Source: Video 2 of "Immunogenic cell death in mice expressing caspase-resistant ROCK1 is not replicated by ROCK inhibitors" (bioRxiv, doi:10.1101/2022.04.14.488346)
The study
During apoptosis, caspases cut ROCK1, which makes it constantly active. The authors use mice whose ROCK1 carries a single amino acid change that stops this cutting (ROCK1nc), and compare them with wild-type mice (ROCK1wt) in cell culture, after liver damage and in liver tumours.

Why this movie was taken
It is one of a pair, ROCK1wt (Video 1) and ROCK1nc (Video 2). Primary hepatocytes from ROCK1nc mice were plated on collagen-coated glass-bottom dishes, serum-starved overnight, then given 1 µM ABT-199, a Bcl2-selective BH3 mimetic, to induce apoptosis. Filming began immediately afterwards. Single panel, transmitted light in grey levels (described as brightfield, 10x DIC objective), no fluorescent marker. Stated interval 3 min, for up to 120 min; the file has 106 frames, which does not fit both figures, so the real duration is uncertain. No clock or scale bar is visible in the two frames seen. The genotype is taken from the file's caption and order; no label in those frames confirms it.

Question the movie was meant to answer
How do the shape and outline of hepatocytes with caspase-resistant ROCK1 change over time after an apoptotic stimulus?

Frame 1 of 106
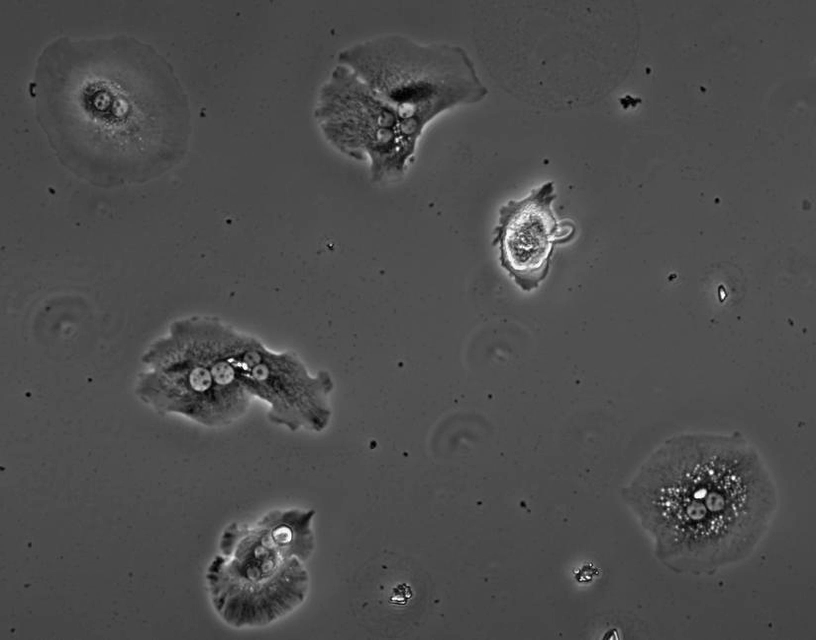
These are primary mouse hepatocytes held flat on collagen by adhesions and actin, whose spread shape balances outward protrusion against actomyosin tension. ROCK1 normally supplies part of that tension when RhoA-GTP relieves its autoinhibition, promoting myosin light chain phosphorylation. ABT-199 blocks Bcl2, which should free BH3-only proteins to activate BAX/BAK, release cytochrome c and switch on caspases. In wild-type cells caspases then remove ROCK1's inhibitory C-terminus, and in other cell types this drives contraction and blebbing. Here ROCK1 should resist cutting, so the movie asks how much shape change remains; RhoA-activated full-length ROCK1, and ROCK2, could still contract the cortex.

At the start, most hepatocytes look intact and adherent: they have broad, thin margins and smooth, round nuclei, often two per cell as is common in hepatocytes. One solitary cell carries many refractile perinuclear granules, probably lipid droplets. Three groups appear to be cells in contact: the left pair, the lower group, and a broad pair whose four nuclei sit two on each side of a cleft. One cell differs: its body is rounded up and refractile, with ragged edges still attached and a bleb-like protrusion on one side. Because filming began right after dosing, this probably reflects incomplete spreading, stress from isolation or starvation, or earlier death, rather than ABT-199. One frame cannot show whether it is actively contracting.

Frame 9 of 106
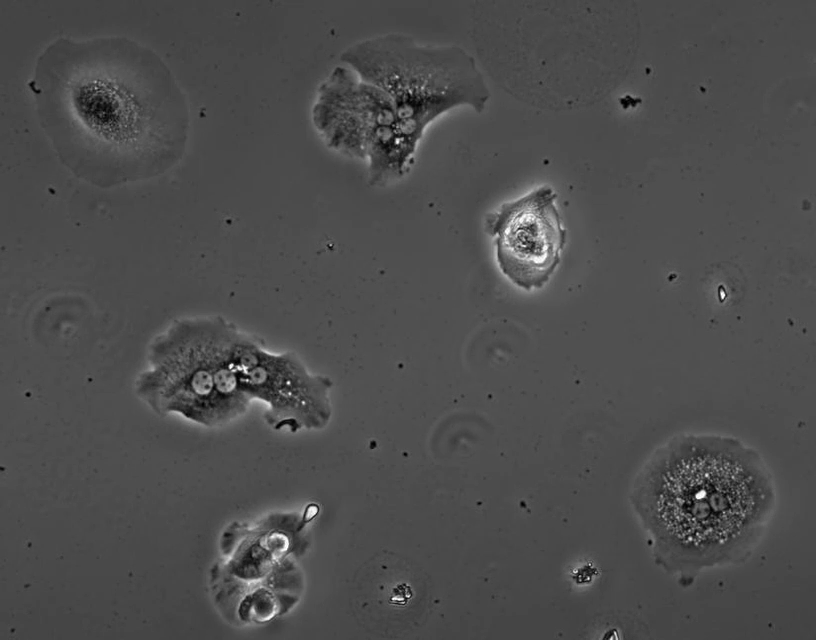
Most hepatocytes are still spread and motile rather than collapsing. In the left pair, dark folds appear at different sites along one cell's free edge, curl into arcs and vanish within a frame or two. These are probably actin ruffles, some closing as macropinocytic cups, since bright vesicles accumulate just behind that edge. Such ruffling usually needs Rac-driven actin assembly and ATP, so this cell is evidently alive.

The rounded cell draws in its large protrusion, loses some refractility and spreads a wider margin, which weakens my earlier suggestion that it was already dying. A reversible bleb needs a working contractile cortex.

The lower group changes most: a fold at its side becomes a rounded refractile body, and a marginal spike swells into a bright bulb, perhaps a local bleb. Granules also multiply in the lipid-rich cell, while the large solitary cell's nuclei become hidden beneath a dark, granular centre. These may reflect stress or vesicle traffic; without a caspase reporter, none proves apoptosis.

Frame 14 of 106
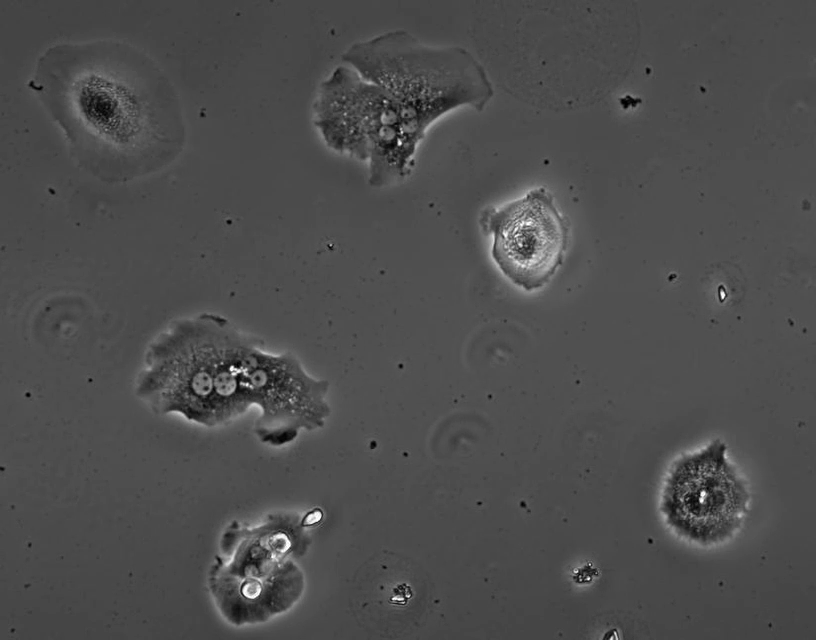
The lipid-rich hepatocyte abruptly contracts, the first clear collapse here. It holds its spread shape at first, then within about three frames pulls in its thin margin and loses over half its area. Granules crowd together, the nuclei are obscured, and the thicker body gains a halo. The edge retracts unevenly, leaving a last tail and a fringe of fine spikes, probably retraction fibres at remaining adhesions. Release of adhesions under existing actomyosin tension, new myosin activation, or both would fit this speed. If the genotype is right, such contraction does not need ROCK1 cleavage; RhoA-activated ROCK1, ROCK2 or MLCK could drive it. Blebbing is not yet prominent, and apoptosis remains probable rather than shown.

The response is asynchronous: the left pair still ruffles, while the large solitary cell's margin is only notched on one side. In the lower group, one refractile body shrinks and moves inward, more like a macropinosome or vacuole than a bleb.

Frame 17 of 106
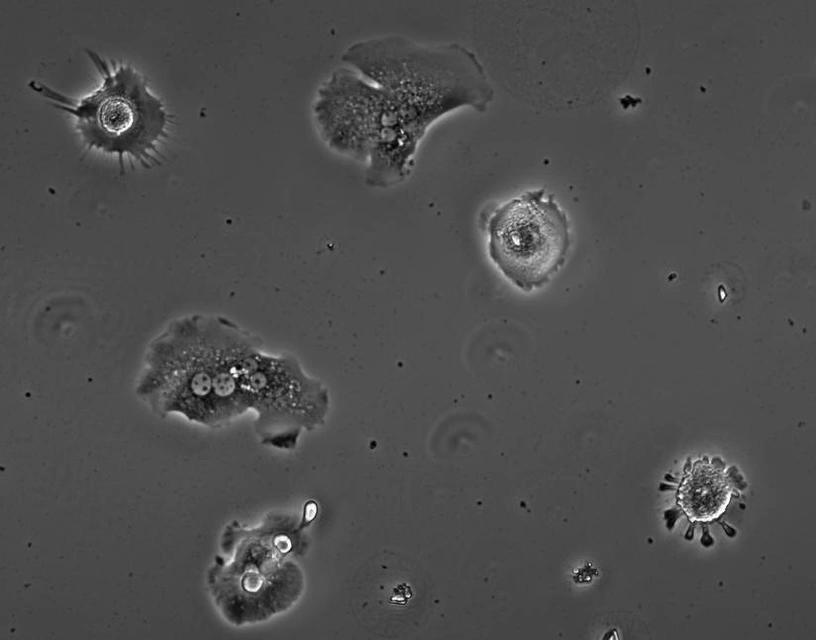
A second hepatocyte now collapses: contraction is overcoming adhesion in the large solitary cell, which had been quiet until now. Its margin first breaks into short spikes around most of the cell, then withdraws while its centre thickens, and in the last step the body shrinks sharply. The long fibres left behind mark adhesions that outlasted the retreat, which argues for cortical tension pulling against collagen rather than simple detachment. Its dark perinuclear region becomes a bright-rimmed, rounded mass, but nuclear condensation cannot be distinguished from cytoplasm piling up.

The lipid-rich cell rounds further, leaving flat, paddle-shaped patches joined to it by narrow necks. They stay in place as the body recedes, so they are probably adherent remnants, not blebs. Neither collapse reports how much force was made. In fibroblasts with the same ROCK1 change, dying cells collapsed without pulling harder than healthy ones (PMC8087448), so resting tension acting on failing adhesions may suffice here too.

In the lower group, the refractile bulb moves outward on a thin stalk; its persistence now makes a cycling bleb less likely. The left pair remains spread, confirming asynchrony.

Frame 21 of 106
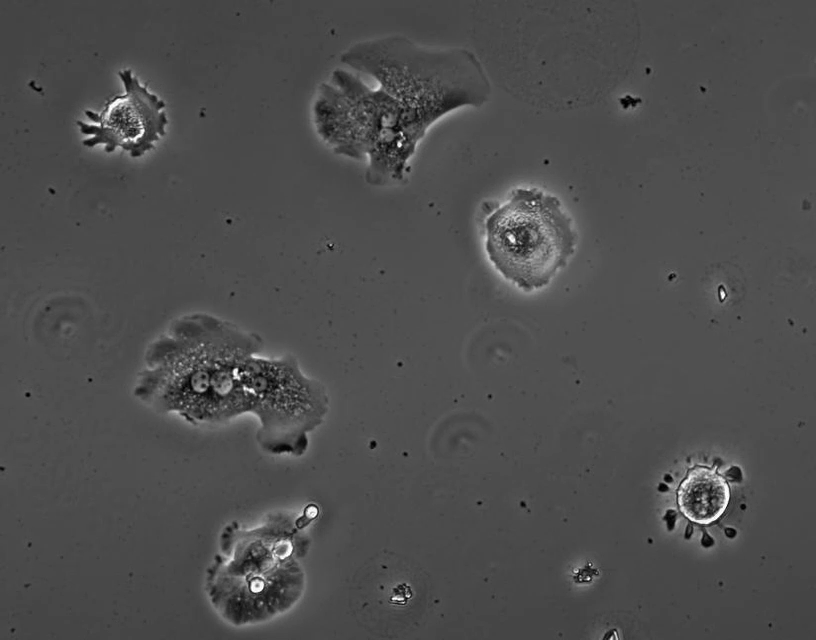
Cortical contraction keeps winning over adhesion in the two collapsed hepatocytes. The solitary cell loses its long fibres quickly, in about two frames, as their far ends let go of the collagen. Its margin then slowly divides into blunt lobes as the body thickens into a refractile dome. Those anchors therefore held only briefly, and the lobes probably form where the edge retracts between remaining adhesions.

The lipid-rich cell becomes smoother and rounder. Most of its necks thin or break while the flat patches stay put, supporting their reading as adherent remnants. Neither cell shows clear cycling blebs, so rounding is proceeding without obvious blebbing. That would fit limited ROCK1 activity, but sparse sampling could miss fast blebs.

The left pair still ruffles briefly, yet its free edge, like that of one cell of the cleft pair, is becoming scalloped. The solitary cell was notched before it collapsed, so this may be an early loss of edge support, though both pairs remain spread.

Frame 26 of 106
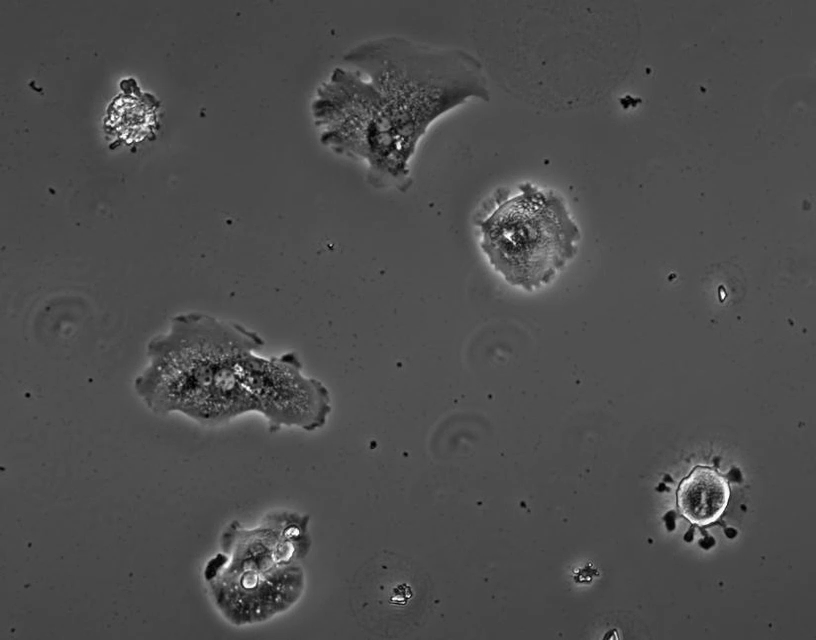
The solitary hepatocyte passes from contraction into vigorous blebbing, probably the execution phase of apoptosis. Its smooth dome breaks up over about two frames into a cluster of small refractile bulges that differ from frame to frame; the marginal lobes then shrink away and the tail shortens into a bulb. Blebs form when cortical pressure pushes membrane off weakened cortex, so in this cell rounding was a stage before blebbing rather than an alternative to it. If the genotype holds, uncleaved ROCK1, ROCK2 or another myosin activator suffices here; whether blebbing is weaker needs the wild type. The lipid-rich cell, which rounded first, barely changes, so rounding need not lead promptly to blebbing.

In the left pair, one cell abruptly withdraws a lobe, leaving brief retraction fibres, then ruffles along its remaining edge. Its neighbour's scalloped margin fills out, weakening scalloping as a sign of imminent collapse. One margin of the cleft pair does become more deeply notched. In the lower group, the stalked bulb elongates, swings and is drawn back toward the body, so it remains tethered, while a dark fold, probably a ruffle, rises on the opposite edge.

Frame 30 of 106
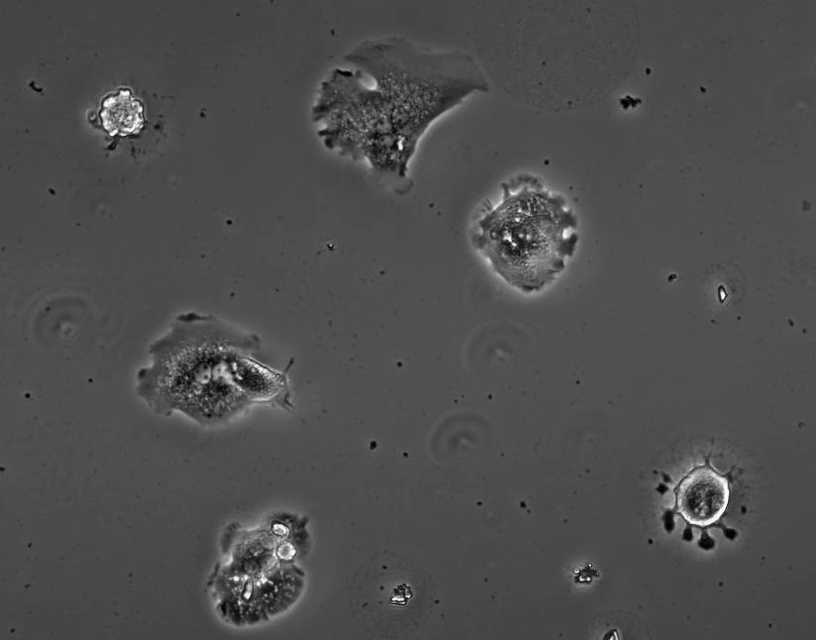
The smaller hepatocyte of the left pair becomes the third to collapse, as tension overcomes its hold on collagen. Its edge is still ruffling at first; the dark folds then dwindle, the cell narrows, and in the last step it snaps back toward its partner as a thick, refractile wedge with retraction fibres at its free end. It recoils toward the contact, so cell-cell adhesion probably outlasts its outer matrix adhesions. The partner stays spread and ruffling with clear nuclei, so contact has not synchronised the response.

The blebbing solitary cell becomes more compact, with fewer, rounder bulges, and leaves specks and fibres on the collagen. Blebbing may be slowing, but detachment could also reshape it. The lipid-rich cell only loses some of its remnants.

In the lower group, the stalked refractile bulb is drawn in over the cell body without bursting, and the dark fold on the opposite edge subsides, which supports a living cell with tethered extensions and active ruffles; one vacuole flattens. The gap between the cleft pair's two cells widens at its outer end behind a new ruffle. Their nuclei lose contrast among gathering granules but can still be made out, so the complete masking that preceded the solitary cell's collapse is not seen here.

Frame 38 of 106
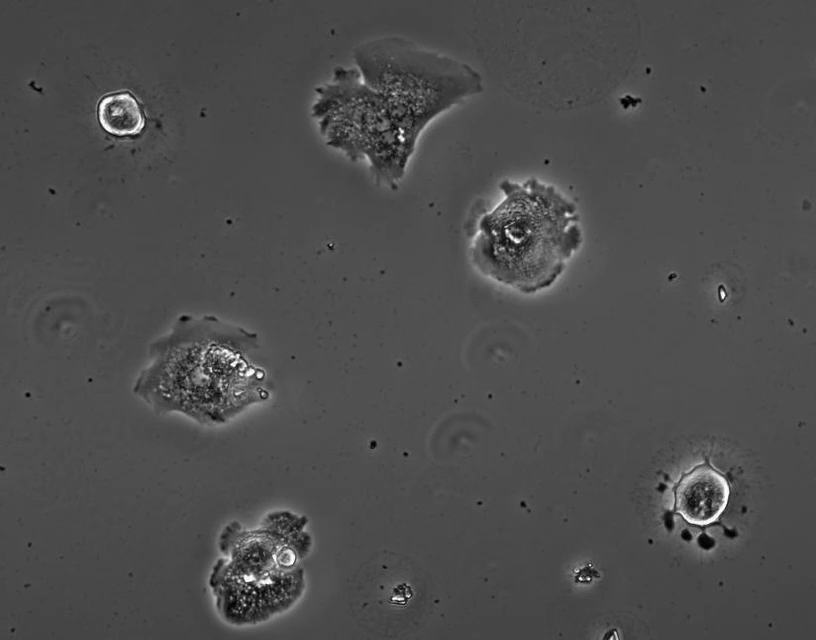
The smaller hepatocyte of the left pair moves quickly from contraction into blebbing, the second clear case of that sequence. It first pulls in its retraction fibres and becomes a smooth, bright-edged dome; about two frames later small refractile bulges crowd its free side, and some end up as beads on short stalks. These may be forerunners of apoptotic bodies, but none has clearly separated. If the genotype holds, uncleaved ROCK1 does not prevent blebbing here.

Its partner stays spread and pushes a thin, ruffling margin beyond the dying cell, over collagen that cell has vacated. It may be filling the space or beginning to engulf its neighbour.

The solitary cell's blebs vanish within about two frames, leaving a smooth, refractile sphere, so blebbing has ended. Myosin activity or ATP may be falling; persistent refractility argues against lysis. The lipid-rich cell remains rounded without visible blebs.

The cell that was rounded at the start has instead kept spreading, and its footprint is now roughly half again as large, so under the same drug it is still building adhesions while its neighbours lose theirs. In the lower group, one vacuole meets another and disappears, by fusion or emptying. The gap between the cleft pair's cells opens to the edge, yet both remain spread.

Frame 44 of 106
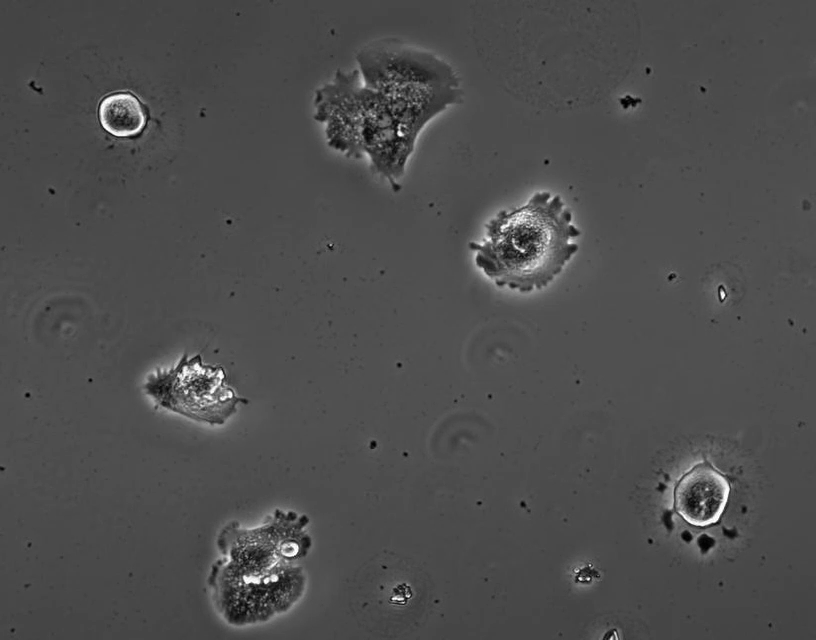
Contraction now overtakes the left pair's surviving partner, the fourth clear collapse. Its ruffles stop early, its nuclei become hidden, and dark vacuole-like spots appear centrally while the margin stays broad. The side bearing its dying neighbour then draws in, and within one frame the whole cell shrinks to a spiky, refractile mass with retraction fibres. The neighbour's remains recoil with it, so the two are still attached. The advancing margin I read as gap filling or engulfment was therefore brief, with no uptake shown.

The cell that was rounded at the start, and later spread, also contracts: one margin pulls in abruptly, leaving stubby projections around much of its edge, while its centre thickens. It may be entering the same program. In the cleft pair, one cell withdraws its pointed corner, and one lobe of the lower group frays into fingers, but all of them stay spread.

The solitary sphere remains refractile without renewed blebbing, so there is still no sign of lysis. If the genotype holds, contraction recurs across cells without ROCK1 cleavage.

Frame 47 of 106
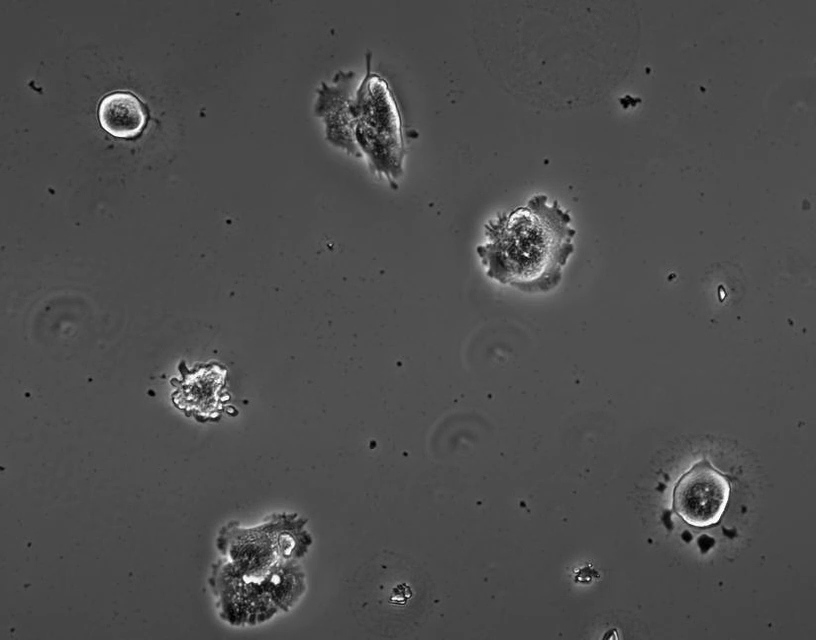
Contraction takes over one cell of the cleft pair, the fifth clear collapse, while its partner holds. Within one frame the larger cell pulls in its smooth, thin margin. Over the next two frames it thickens into a bright-edged ridge, leaving a long thread and a small dark remnant outside the retreating edge, as expected if tension outpaces adhesion release. The smaller cell stays flat and scalloped, and a deep groove now separates the two. As in the left pair, contact does not make the cells contract together.

The left pair's shrunken mass moves into blebbing: its spikes shorten and, about two frames after the collapse, small rounded bulges and stalked beads ring it. If the genotype holds, uncleaved ROCK1 again does not prevent this sequence, though the two cells' blebs cannot be separated.

The initially rounded cell remains attached by its lobed fringe while its centre thickens. In the lower group, the round vacuole distorts and the margins fray into finer spikes, possibly early contraction. Both older spheres are unchanged.

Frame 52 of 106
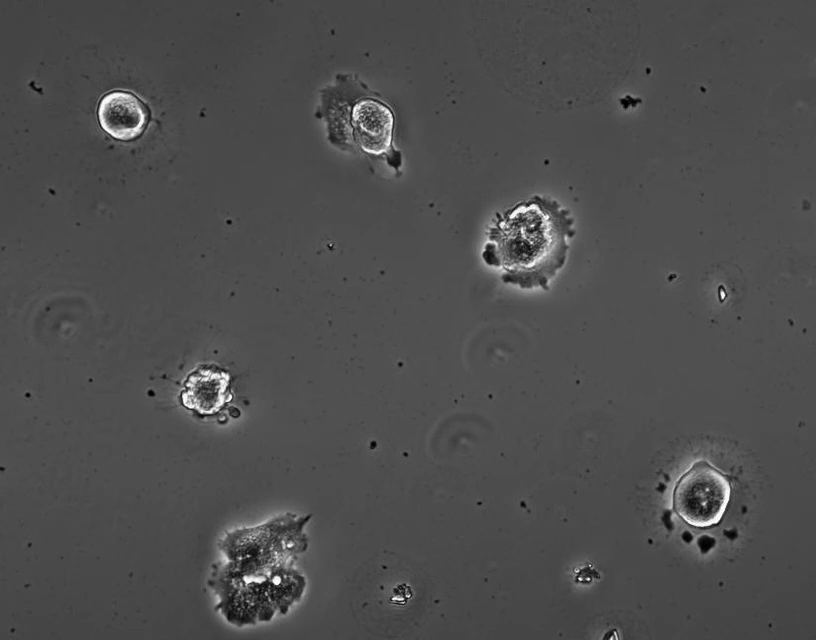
The contracting cell of the cleft pair completes its rounding while its partner stays flat. It rounds from one end: a smooth, refractile dome forms there first, then the body draws toward the opposite tip over about four frames. A last tail narrows into a neck ending in a dark patch on the collagen, probably an adherent remnant. The neighbour stays flat against it, so contraction is again not shared through contact. No blebs are visible yet.

The cell that was rounded at the start continues a slower, partial contraction. Its centre thickens while its fringe splits into narrower lobes, and one edge lobe condenses into a dark pad on a short neck; persistent adhesions probably slow its collapse.

The left pair's mass compacts as its stalks shorten into fewer, rounder bulges. Two small bodies lie beside it, possibly released apoptotic bodies, though thin tethers could escape detection.

In the lower group, the round vacuole shrinks and disappears, perhaps by emptying, while one corner is pulled into a point; the group remains spread. Both older spheres are still unchanged.

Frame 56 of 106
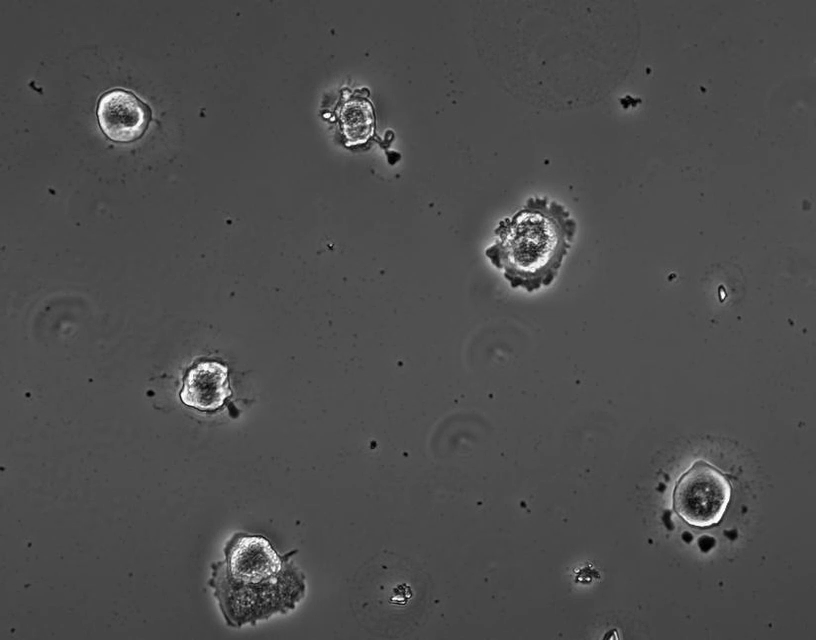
Contraction reaches the lower group, where one hepatocyte's tension overcomes its hold on collagen, the sixth clear collapse. Its outer margin first smooths and draws in over about two frames, leaving its pointed corner as a fibre; then in one step it becomes a refractile dome against its flat partner. Recoil toward the contact again suggests that cell-cell adhesion holds longer, without synchronising the two.

The cleft pair passes from rounding into blebbing: a bulb swells on the tail, then bulges appear around the body as the flat neighbour withdraws into lobes and beads. Both cells are probably now involved. If the genotype holds, uncleaved ROCK1 again permits this sequence.

The left pair's mass smooths as its bulges merge into a few broad ones, so blebbing is probably subsiding. One small body disappears against it and the other is joined by a stalk, weakening my reading of released apoptotic bodies.

The initially rounded cell's centre domes while its lobed fringe stays adherent. The solitary sphere begins to pale along one side and its outline starts to widen, about 20 frames after its blebbing ended, perhaps the first water entry; the lipid-rich sphere remains refractile. Neither shows evident lysis.

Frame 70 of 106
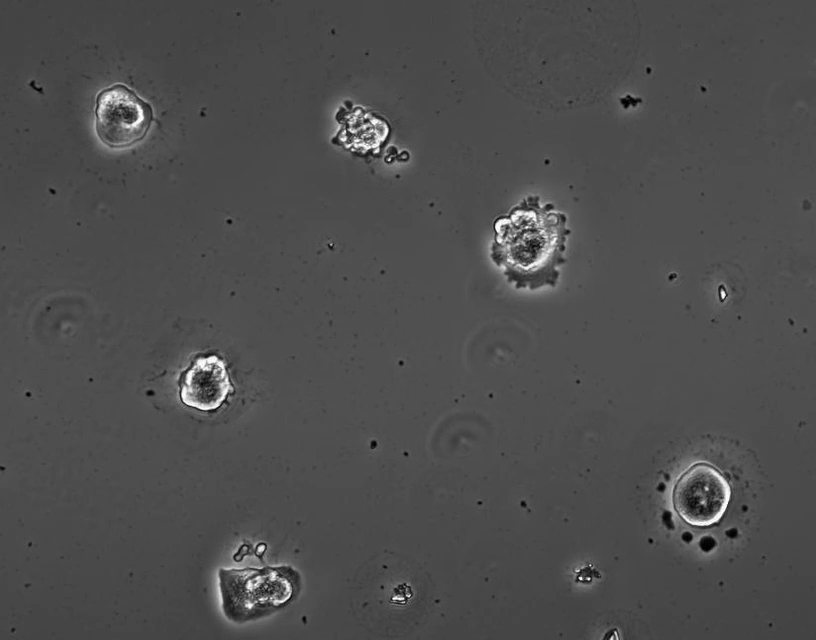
Blebbing now starts before detachment in the initially rounded hepatocyte: small bulges on one side enlarge into a few refractile blebs while its lobed fringe still grips the collagen. The opposite fringe spreads slowly, splits, then withdraws within about two frames. Full rounding is therefore not a prerequisite for blebbing.

The cleft pair fragments as well as blebs. Its tail thins and breaks, leaving a beaded piece that stays apart and keeps changing shape, the best candidate yet for an apoptotic body. If the genotype holds, uncleaved ROCK1 does not prevent such separation, although contraction against the anchored tail may have helped.

In the lower group, the dome blebs quickly, and its refractile mass then lies over or within the still-flat partner, leaving beads on threads outside. Overlap, recoil and early engulfment all remain possible.

The solitary sphere slowly loses refractility and gains a clear, smooth crescent, probably membrane blistering or early swelling toward secondary necrosis. The lipid-rich sphere remains refractile, and the left pair's mass changes little.

